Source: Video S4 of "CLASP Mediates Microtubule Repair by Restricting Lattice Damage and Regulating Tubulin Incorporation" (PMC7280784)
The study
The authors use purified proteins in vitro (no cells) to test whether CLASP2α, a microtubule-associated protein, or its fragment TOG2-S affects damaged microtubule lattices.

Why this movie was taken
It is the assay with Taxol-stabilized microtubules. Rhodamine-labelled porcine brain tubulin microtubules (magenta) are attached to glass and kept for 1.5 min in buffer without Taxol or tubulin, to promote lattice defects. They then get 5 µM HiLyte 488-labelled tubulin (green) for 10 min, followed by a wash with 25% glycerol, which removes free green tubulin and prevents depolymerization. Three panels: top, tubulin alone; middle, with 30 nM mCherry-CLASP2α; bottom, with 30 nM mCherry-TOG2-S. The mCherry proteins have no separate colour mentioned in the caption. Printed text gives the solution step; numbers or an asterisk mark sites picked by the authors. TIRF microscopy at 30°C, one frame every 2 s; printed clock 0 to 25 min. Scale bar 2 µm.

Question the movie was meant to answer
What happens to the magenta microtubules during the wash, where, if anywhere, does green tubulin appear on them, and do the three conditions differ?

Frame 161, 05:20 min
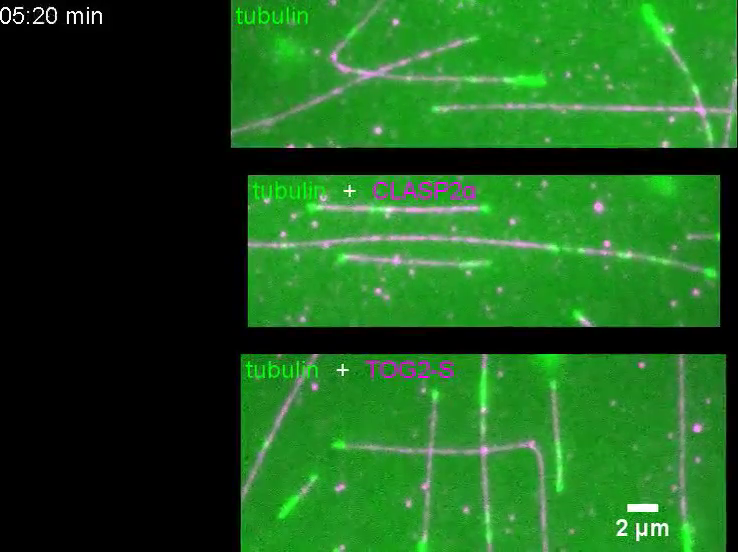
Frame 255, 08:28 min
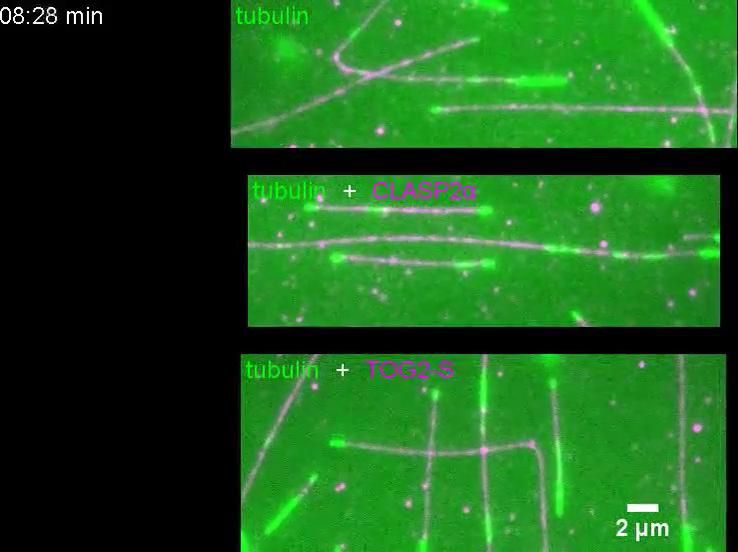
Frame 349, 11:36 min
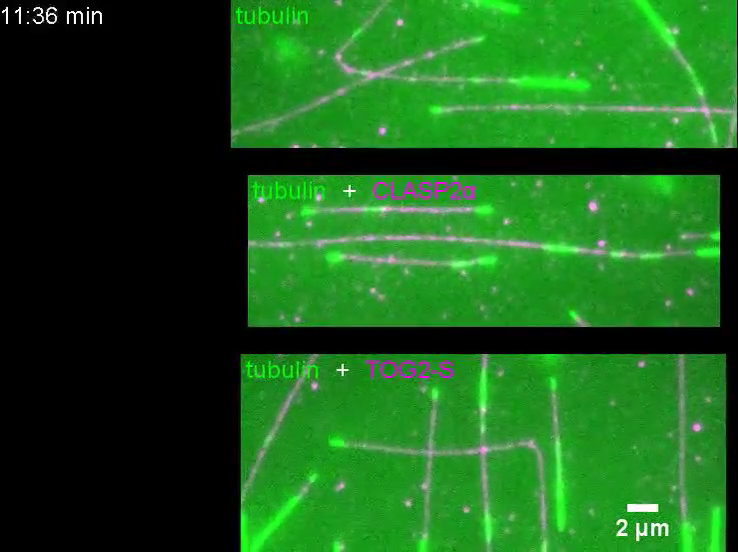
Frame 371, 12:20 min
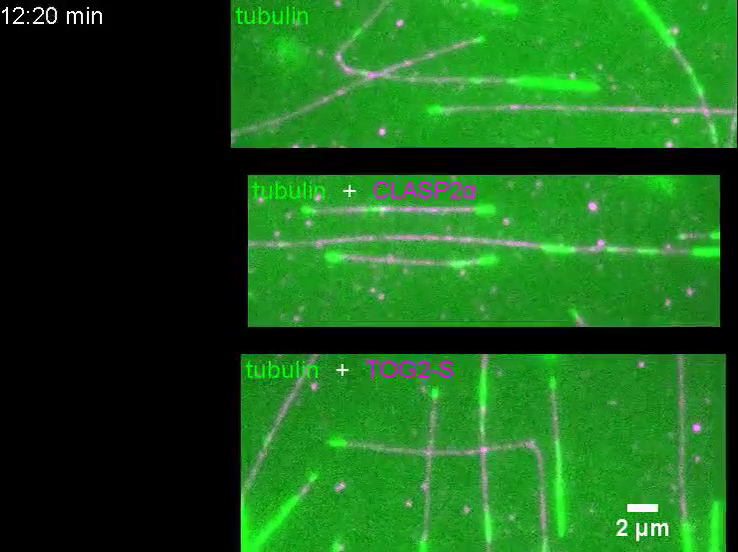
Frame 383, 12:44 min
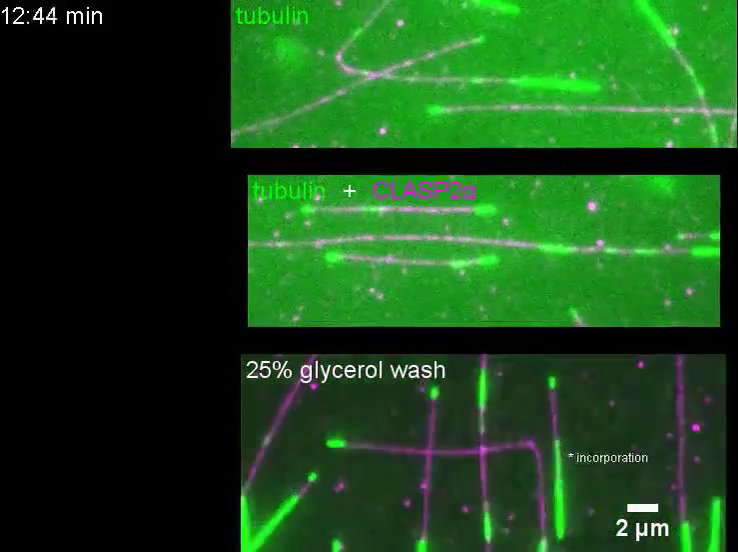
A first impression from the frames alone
The outer segment straightens only after its gap is bridged, as if repair restored bending stiffness. Frames: before and during filling, the outer segment bends away to one side. After new tubulin spans the gap (by about 06:30), it swings sideways by roughly 1.3-1.5 µm (between about 07:08 and 08:28) and then lies nearly in line with the rest of the filament. A smaller straightening follows near 12:10. Established: an intact tube is much stiffer than a lattice missing protofilaments. Inference: while gapped, the filament had a soft hinge and held a bend. Filling the wall stiffened the hinge, and elastic recoil pulled the segment straight once a weak surface contact gave way. The notes read the swing only as evidence of a mechanical link; here it could be a readout that repair restores rigidity. Flow or chance release from the glass could give the same movement.

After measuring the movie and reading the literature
Microtubule end swings sideways, but its repaired gap stays straight
In one microtubule, the outer part does swing about a micrometre sideways, but it pivots several micrometres past the repaired gap and ends up bent the other way, which fits a filament slipping between contacts with the glass better than repair restoring stiffness.

The tests that would settle whether repair restored stiffness (an unattached gapped filament followed before and after filling, many filaments, controlled force) cannot be run here. This is one swing of one filament. Tests that could be run went against the finding.

The first reader saw a gapped, CLASP2α-treated microtubule whose outer part swung into line after new tubulin bridged the gap, and proposed that repair had turned a soft hinge into a stiff wall.

The swing is real: about 1.1 µm sideways between 07:08 and 08:20, in separate steps, while neighbours and a bead hold still. It is the only one of 26 filament windows in the three panels to move sideways by more than 2 px.

But the hinge is in the wrong place. The filament at the gap and for micrometres beyond does not move; it pivots about 5 µm away, between sites 2 and 3. The gap itself is within about 2° of straight before and after. And the segment does not straighten: its bend goes from +9.4° to -10.1° and stays there almost four minutes. A rod relaxing in a viscous fluid should stop at straight within seconds (my estimate).

A second sudden move near 12:10 lines up the outer parts, but carries sites 2 and 3 by 0.30 µm and leaves a new bend of about 4-6° at the repaired gap. Timing is weak too: green was still rising in the gap during the swing, and the authors' box around completion in Figure 3C falls later.

Two measurements lean the other way. The gap angle changes by 1-3° over minutes toward straight, and position jitter at the gap centre falls as it fills. The first is near fit scatter. The second is probably contrast, since the empty gap is almost dark and the filament just beyond it never jitters more than 0.11 px.

The plain account is that a loosely attached far end slipped between surface contacts. That is inference: no contact is imaged, the tip is outside the crop, and pushing by the growing end or a weak spot at site 3 remain possible.

The broader idea is already in the paper, which scores straightening after laser-induced bending as repair, 18% with tubulin alone against 62% with CLASP2α. In its Video S1 the bend sits at the damage and falls from 27.6° to 4-7°. Here the bend is not at the repaired gap. I score it low.

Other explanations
1) Repair of gap 1 stiffened a hinge and recoil straightened the filament (about 4%). FOR: swing follows first bridging; gap angle changes 1-3° and gap-centre jitter falls. AGAINST: pivot about 5 µm away, final bend opposite, filling incomplete, later step makes gap 1 more bent.

2) Weak spot at the inner edge of site 3 sets the pivot (about 15%); driven by its own repair (about 4%). FOR: pivot borders a low-rhodamine, green-filled region. AGAINST: site 3 green rises gradually, 61 at frame 151 to 78 at frame 215, with no trigger; it is bent both before and after. A glass contact there predicts the same shape.

3) Flow pulse (about 5%). AGAINST: neighbours and bead did not move with it; no solution change is labelled at 07:08 or 12:10. A weak flow moving only this loose segment is not excluded.

4) Drift, focus or codec (under 2% for the swing). The second step does coincide with a burst of frame-wide change at frame 367, but the published kymograph shows an offset at about that height, so it is probably real.

5) Growing end pushing on something off-field (about 10%, may combine with the first explanation): not visible.

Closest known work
Nearest, opened: the source PMC7280784. Same: straightening of a bent, damaged microtubule as a sign of repair, with CLASP2α. Different: laser damage, bend AT the damage, many filaments. Left as new: nothing supported, only an unexplained swing of one filament. Opened at passages: PMC13159159 (kinesin buckling and limits of self-repair; no local kinks before breakage), PMC13345139 (CLASP2 repair of kinesin damage; no mechanical readout in the passages returned), PMC7611741 (self-repair against motors; no stiffness readout in the passages returned). Softening under cyclic bending is cited by the source as ref. 2 (I recall Schaedel et al. 2015); PMC4620915, which I tried from memory for it, is not in the open collection.

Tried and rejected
Drift or stage motion: rejected by neighbours and bead. Angle across gap 1 from x 584-612: contaminated by a bead at x about 605 after frame 367, replaced by a bead-free fit. Fluctuation as stiffness readout: outer angle SD 0.4-0.5° before and 0.3-0.4° after, uninformative on a held filament; falling jitter at the gap centre is confounded by contrast. First cross-correlation script failed, rewritten. Positive case: mmc3 kink before damage -2°, 27.6° at frame 230, 4.1-7.1° from frame 370, so a damage hinge that relaxes can be measured. It was measured with a separate line fit, not the tracker used on the main movie. In the main movie the tracker does find the swing and the later kink at gap 1.

